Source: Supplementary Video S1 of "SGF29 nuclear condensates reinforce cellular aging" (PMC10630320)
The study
The authors ask how SGF29, a histone-mark-reading subunit of the SAGA transcriptional coactivator complex, is organised inside the nucleus, and whether that organisation matters for cellular senescence. They work mainly in cultured human mesenchymal progenitor cells (hMPCs).

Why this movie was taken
It is part of the basic description of how SGF29 behaves in live cells. hMPCs were infected with a lentivirus carrying SGF29 fused to EGFP, seeded in glass-bottom dishes 48 h after infection, and imaged 24 h later on a temperature-controlled Andor Dragonfly microscope with a 60x oil objective. Green is EGFP-SGF29, the only marker; no drug treatment is mentioned. Methods give one image every 2.5 min; the clip covers about 47.5 min of a longer recording. A clock in minutes is printed at the top of the frames. Scale bar 10 µm.

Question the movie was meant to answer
How is EGFP-SGF29 distributed in the living cell, and does that distribution change over time, and if so how?

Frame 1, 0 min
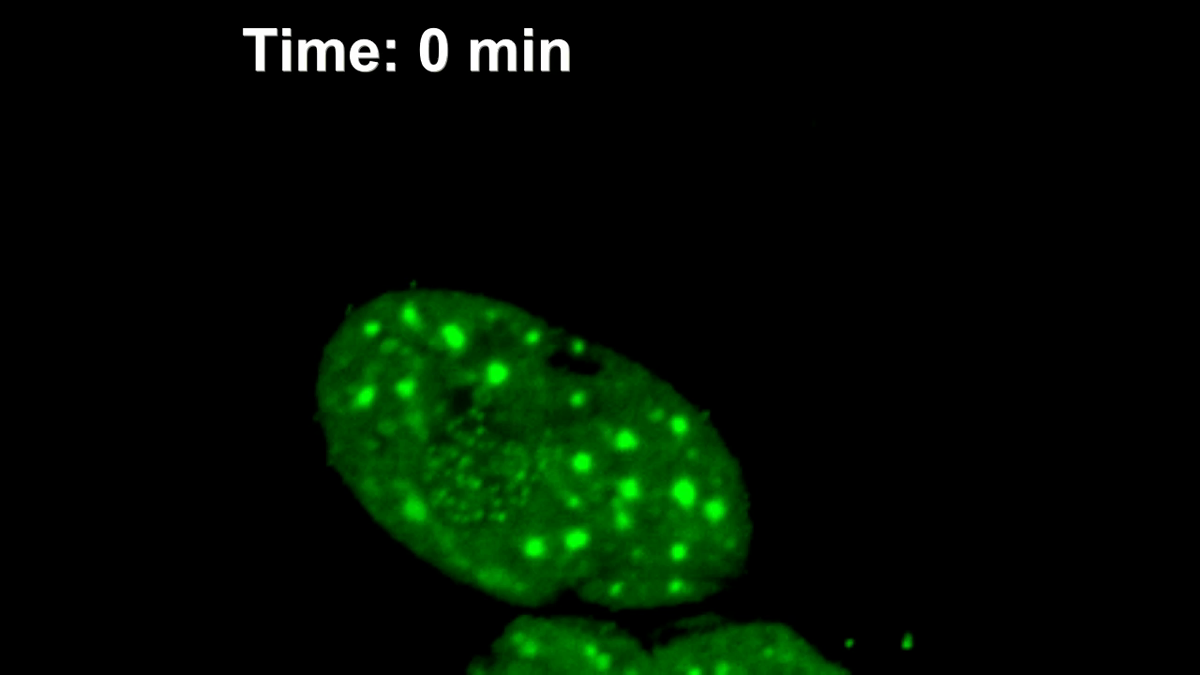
SGF29 is the subunit that lets the SAGA coactivator recognise active chromatin: its tandem Tudor domains bind di- and trimethylated H3K4 at promoters, helping SAGA's GCN5/PCAF module acetylate histone H3 there and support transcription. Here human mesenchymal progenitors express EGFP-SGF29 from a lentivirus, on top of any endogenous protein, and the movie asks whether the protein simply spreads with chromatin or gathers into bodies, and whether those bodies persist, move, fuse or dissolve.

At the start, SGF29 is almost entirely nuclear and already split between two pools. A dilute pool fills the nucleoplasm, while some two dozen compact, mostly rounded foci of varied size concentrate the protein well above it. A neighbouring nucleus, partly in view, has similar foci, so the pattern is not peculiar to one cell. The smooth oval outline and absence of condensed chromosomes fit interphase.

One region instead holds a cluster of much finer granules on a dimmer background, perhaps a nucleolus with SGF29 at small internal sites. The nearly empty gaps may be nucleolar space or folds of the envelope; without a second marker I cannot tell.

Rounded foci suggest condensates, but one frame cannot separate liquid droplets from SGF29 bound to existing nuclear bodies or aggregated by overexpression. Fusion, or its absence, will be informative.

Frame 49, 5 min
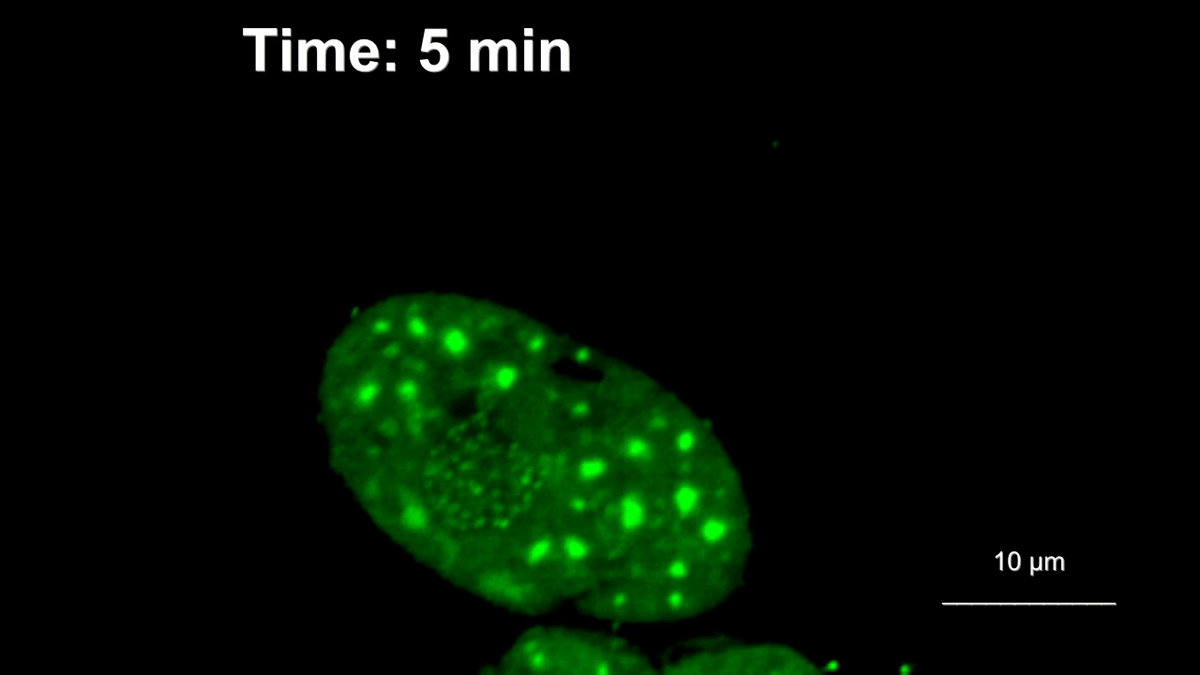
Two neighbouring SGF29 bodies appear to be fusing, the first sign in this cell that some foci can behave like liquid. In the half of the nucleus away from the granular region, a large focus and a smaller, dimmer one started about 1.8 µm apart. They drew together to 1.5 µm and touched through a bridge at 5 min. In the present picture, which has just arrived and is shown mostly under a clock of 7.5 min, they form one brighter, elongated body that has not yet rounded up. I date later pictures the same way. Chance encounter by slow movement in the chromatin, then coalescence driven by surface tension, would explain this order. Fusion taking minutes suggests viscous material or chromatin holding the bodies back. Two foci overlapping or sticking without mixing remains possible; rounding would favour fusion.

Most other large foci persist and keep their neighbours while the nucleus shifts slightly, so they are probably confined by surrounding chromatin. Several change outline, becoming oval, which suggests they are deformable, though slight rotation or focus change could contribute. The fine-granule region remains distinct and shows no coarsening.

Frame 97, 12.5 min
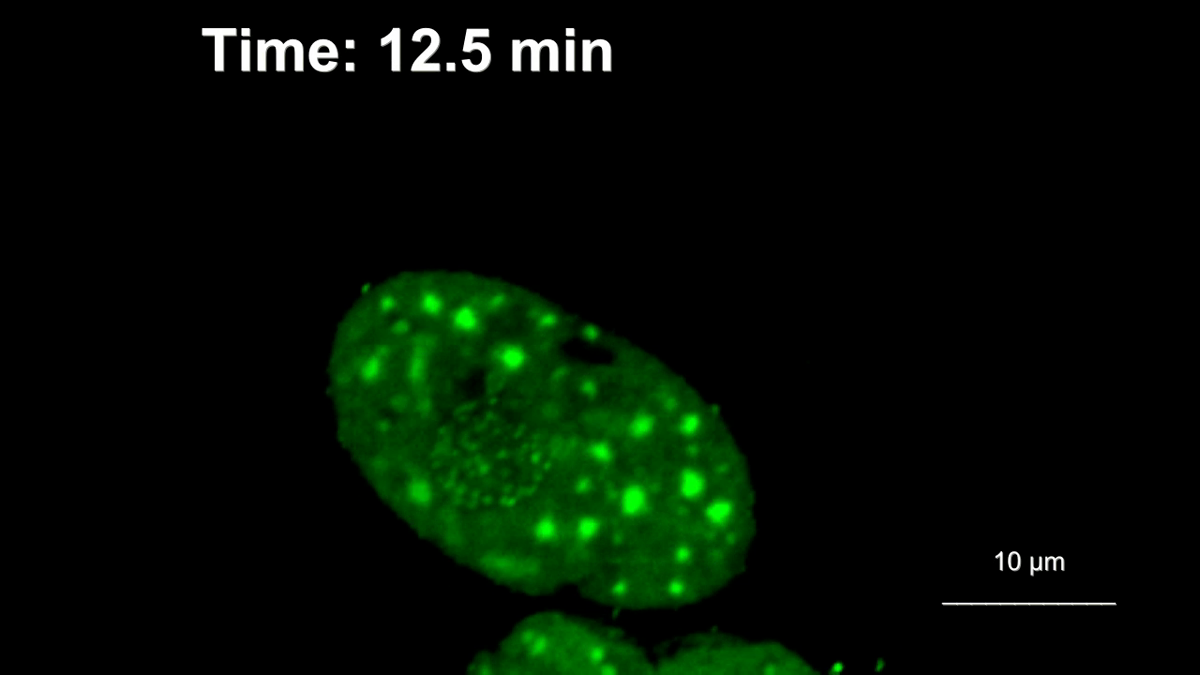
The fused SGF29 body is relaxing, which strengthens the case for true coalescence. It stayed lopsided and about one and a half times as long as wide at 7.5, 10 and 12.5 min. In the present picture, from 15 min, it is a compact, nearly round body of about 1.8 by 1.5 µm that has not separated again. Surface tension acting on a viscous condensate would do this, and about 10 min from contact is slow for a micron-sized droplet, so the material is probably thick or the surrounding chromatin resists it. In human nucleoli, the viscous nucleoplasm sets the pace of rounding (PMC6879204). Rotation could contribute to the apparent rounding.

Closeness alone does not bring fusion: two foci near the nuclear edge come within 2 µm at 10 min, become rounder, and then draw back to about 2.4 µm, probably held apart by chromatin.

In the opposite half, a once-compact focus loses its shape and is replaced by a dim, elongated streak, while a focus near the fused body becomes smaller. SGF29 may be exchanging with the nucleoplasm, or these bodies may be stretching or leaving the focal plane. Most other foci, and the fine granules, persist.

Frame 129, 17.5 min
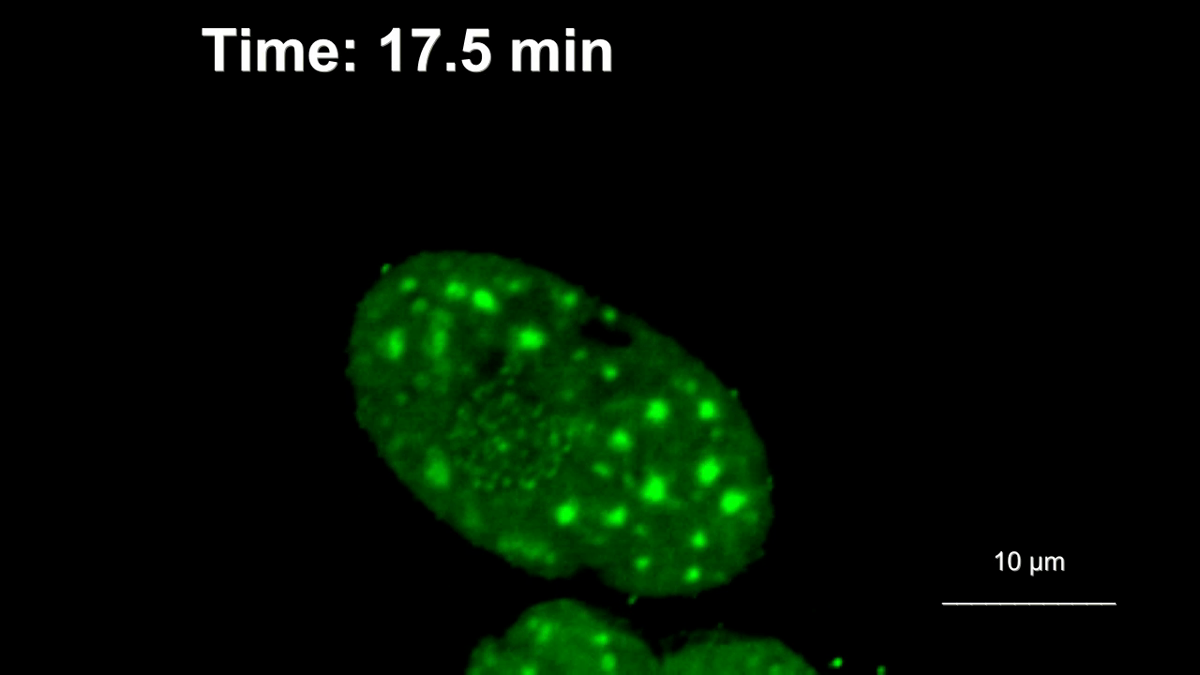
SGF29 bodies keep moving and changing shape over these five minutes, but no new pair clearly fuses. The earlier fused body finishes its rounding, reaching a nearly circular outline at 17.5 min. Beside the envelope in the half with the granules, two foci draw from roughly 2.1 to 1.8 µm apart and nearly touch, still as separate peaks. Beyond the granular region, another neighbouring pair instead moves apart, from about 2.4 to 2.9 µm, while one member stretches and then becomes irregular. The whole nucleus shifts by over a micron, but such opposite changes in spacing cannot come from drift alone. They fit bodies jostled within slowly moving chromatin, where encounters are partly random, though slight rotation could contribute.

The dim streak has gained a brighter core, so that body did not simply dissolve; SGF29 may be regathering there, or the body may be returning to focus. Another focus beside the granules becomes broader and more diffuse. The granules persist without coarsening, suggesting their SGF29 is anchored differently from that in the larger bodies.

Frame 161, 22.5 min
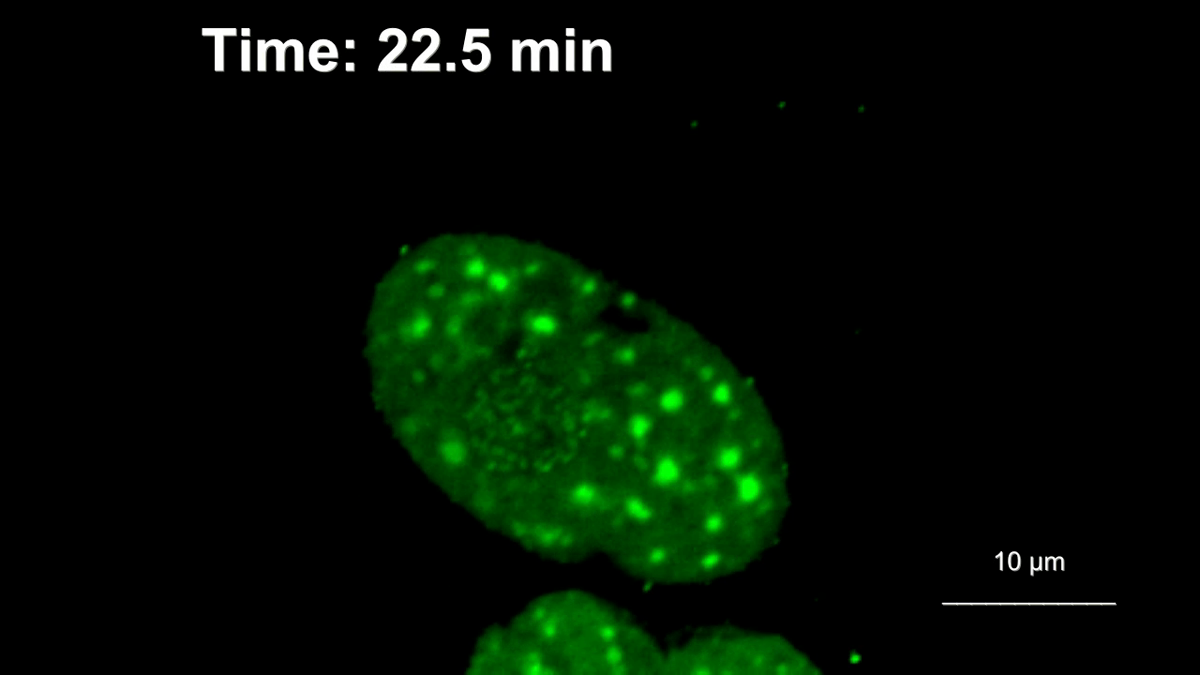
SGF29 bodies stretch and recover within minutes, more evidence that they are soft rather than rigid aggregates. The roughly round body on the near side of the pair that had been separating becomes a short rod by 22.5 min, then is compact again by 25 min. Surface tension could restore its shape after chromatin deforms it, though rotation or movement during acquisition could exaggerate the rod. That pair separates further, from about 2.9 to 3.2 µm, while two large foci near the centre of the half without granules approach from about 2.7 to 2.4 µm. The close pair near the envelope almost touches but still has two peaks, so no fusion is established.

The dim streak's core fades again, so the possible regathering I noted did not last; SGF29 may be dispersing there or leaving focus. By contrast, the diffuse focus beside the granules becomes rounder. The granules still do not coarsen, consistent with separate anchoring, but they start to lose contrast against the nucleoplasm after holding it until 17.5 min. Either SGF29 is leaving these sites or they are slipping from the focal plane.

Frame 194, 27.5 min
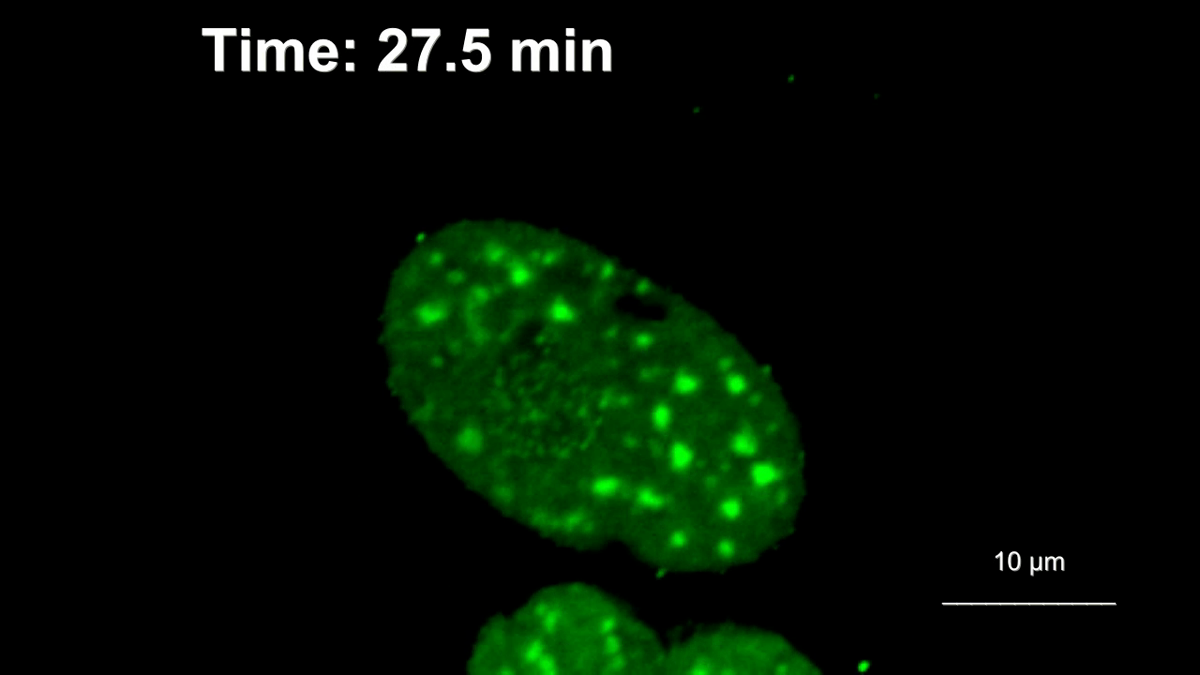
SGF29 bodies keep meeting and parting without merging, so fusion in this nucleus looks rare rather than the automatic result of contact. The close pair near the envelope draws back from about 1.6 to 1.9 µm, and one partner becomes dimmer and irregular, so its near-contact ended without coalescence. The pair that had been separating reverses, from about 3.2 to 2.5 µm. Its nearer member stretches into an oval again, while the other becomes compact and then elongates once more. Reversals like these suit confined jostling by chromatin better than steady attraction, and the repeated deformation fits soft material, though tilt or focus shifts could add to it.

The dim streak becomes a curved band with a brighter end beside a darker pocket. SGF29 may be spreading along a compartment edge, possibly a nucleolus, or a tilted structure may be entering focus. The granules, still somewhat fainter, and most large bodies persist, so the overall two-pool organisation remains stable.

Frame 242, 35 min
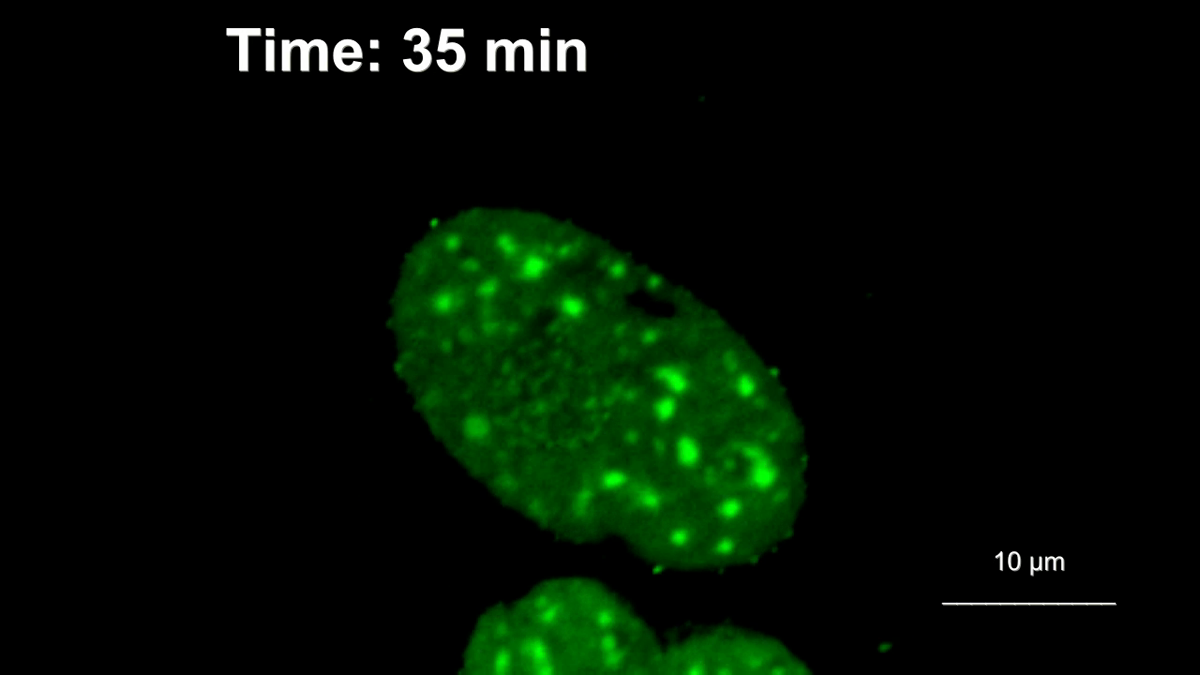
SGF29 bodies now probably merge at two places, so fusion is less exceptional than my last note suggested. At the end of the nucleus away from the granules, two large bodies close from about 2.1 to 1.8 µm and touch by 35 min, and by 37.5 min, the present picture, they form a hook around a darker pocket. Incomplete coalescence around chromatin or another excluded structure could give that shape. Closer to the granules, a small focus touches a large body by 35 min, and together they form one bent body. Neither product has rounded, so overlap or sticking remains possible. The bent body also approaches the focus beside it, from about 2.3 to 1.6 µm, without joining.

The curved band breaks into spots and one becomes a compact focus, so it was not a lasting coat on a compartment edge; SGF29 may be regathering, or the structure tilting. The diffuse focus becomes a rounder, still dim disc. The granules do not coarsen but keep fading against the nucleoplasm, now about a quarter below their starting contrast after correction for overall dimming. That could be loss of SGF29 or a local shift of focus.

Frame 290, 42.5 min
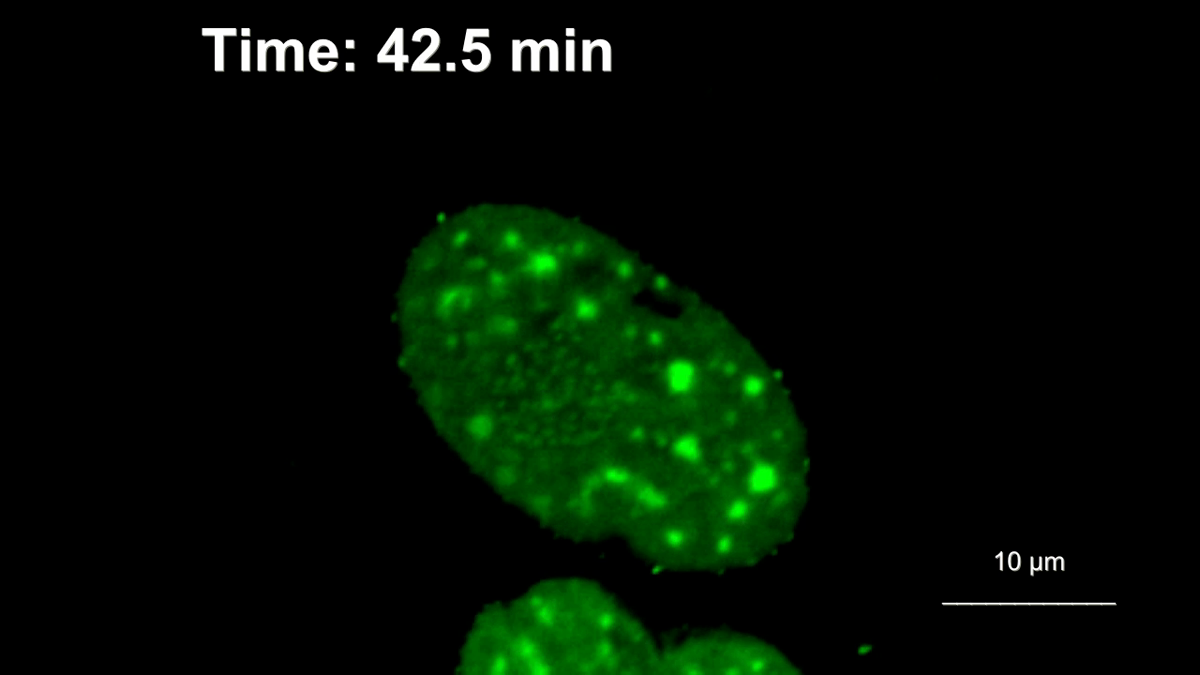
SGF29 bodies complete two fusions, which settles much of the doubt left by the hook and bent body and makes "rare" in my 27.5 min note too strong. The bent body and its neighbour, still separate at 37.5 min, are one large oval of about 2.3 by 1.5 µm by 40 min, which shortens and thickens by 45 min, the present picture, into a compact body about 2 µm long. It keeps nearly all the SGF29 signal of its parents, as fusion should. The hook loses its arm and becomes a compact bright body over the same interval, leaving a faint remnant where the arm was. Joining within one imaging step, then slower rounding without separation, fits surface tension acting on viscous condensates; tilt is a weaker explanation for both together. Fusion concentrates SGF29 into fewer, larger bodies here. The compact body left by the hook and its next neighbour also draw steadily together, from about 2.6 to 2.1 µm, still as two peaks.

Other bodies change differently. Near the envelope indentation, two foci and a dim streak become a continuous arch whose peaks dim, while a focus at the opposite end opens into a curve. SGF29 may be spreading along chromatin or a compartment edge there. The granules neither coarsen nor regain their contrast.

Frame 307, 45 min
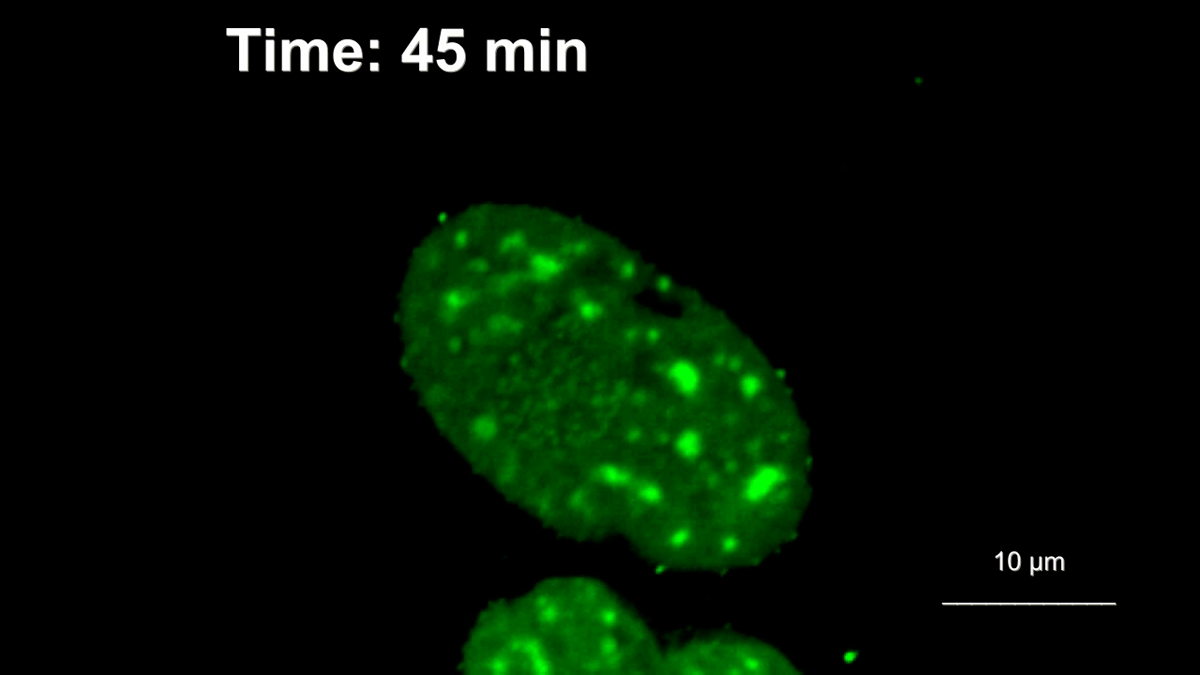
SGF29 bodies go through another fusion at the end of the nucleus away from the granules. The large compact body there and its smaller neighbour, which had closed to about 2.1 µm, are replaced within one imaging step, by 47.5 min, by a single bright body. It is roughly 2.7 µm long and 1.5 µm wide, stretched along the line that joined them. The neighbour's old site is left empty, and the single body holds about as much SGF29 signal as the two had together, so joining explains this better than dissolution or one focus leaving the plane. Contact itself fell between images, and rounding is still to come. Repeated coalescence is moving SGF29 into fewer, larger bodies here. The other large fused body stretches slightly again without splitting.

The arch near the envelope indentation resolves back into two bright foci with a fading arm, and the opened curve at the opposite end closes into a focus. This weakens my idea of SGF29 spreading along a surface: stretching and recovery, or tilt, fits better. The triangular body near the centre also rounds, as a soft condensate would. In the half with the granules, by contrast, the brightest body loosens and dims; SGF29 may be leaving it, or that side may be tilting from focus. The granules stay faint and do not coarsen.

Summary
SGF29, the H3K4me-reading subunit of SAGA that is also shared with the ATAC coactivator (PMC5599802), occupies two nuclear pools in this interphase cell: a dilute nucleoplasmic pool and some two dozen dense bodies. The pattern is already present at 0 min and persists to the end. The bodies are jostled, probably by slowly moving chromatin, so neighbours approach and part, and several stretch and recover (17.5–30 min). Times are those shown for most of each picture; the clock changes a few frames after the picture.

Some encounters end in coalescence. Two bodies bridged at 5 min, were one body at 7.5 min and nearly round by 15–17.5 min. A bent body and a hook formed by 37.5 min. The bent body joined its neighbour by 40 min, and both products were compact by 45 min. Another pair, closing from about 3.1 µm at 32.5 min to 2.1 µm at 45 min, was one elongated body at 47.5 min. The bent-body and final fusions kept the parents' combined signal to within about 10%. Joining followed by slow rounding fits viscous condensates, with chromatin probably resisting movement and fusion. Contact is not sufficient, since a close pair near the envelope drew apart again by 30 min. Fusion leaves fewer, larger bodies in the half away from the fine granules. The granules never coarsen, but lose over a quarter of their contrast after 17.5 min.

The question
EGFP-SGF29 is nuclear, dispersed at low level and concentrated in discrete, mostly rounded bodies (0 min; similar in the neighbouring nuclei). The two-pool organisation is stable, but individual bodies move, deform and fuse (0–17.5 and 35–47.5 min), shifting some SGF29 into larger bodies.

The movie answers distribution and change clearly at this level, but only partly shows what the bodies are. Fusion and rounding support liquid-like condensates. Other movies of the same paper help: a bleached body in another hMPC regains most of its signal within about 20 s, and SGF29 droplets tens of micrometres wide round up within about 3 s in vitro. So the roughly 10 min needed here by micron-sized bodies probably reflects their nuclear surroundings or other components, not SGF29 that cannot move. One optical plane every 2.5 min cannot exclude tilt or focus shifts for every event, and the tagged protein is expressed on top of any endogenous SGF29.

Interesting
First, the fine granules stay small while large bodies fuse elsewhere, and they slowly fade. They may be SGF29 at fixed sites, perhaps in a nucleolus; the other hMPC nucleus has similar granule patches. I am confident that they do not coarsen, but unsure of their identity and whether fading means loss or focus. Nucleolar markers such as fibrillarin or UBF, with z-stacks and FRAP of both structures, would test this.

Second, the clear fusions all occur in the half away from the granules, while bodies in the granule half lose condensed signal late (40–47.5 min). Chromatin away from the granules may be more permissive, large bodies may simply be closer together, or the granule half may tilt out of plane. Confidence is low from one nucleus. Tracking bodies in 3D in many nuclei alongside labelled chromatin, and comparing fusions per encounter, would separate these.

Third, one body beside the granules became a smooth, dim disc by 37.5 min and remained so at 47.5 min, unlike its brighter neighbours. Its composition may differ, or it may lie partly out of plane. Confidence is low to moderate. Z-stacks, co-staining for SAGA and ATAC subunits and nuclear-body markers, and endogenously tagged SGF29 would help.

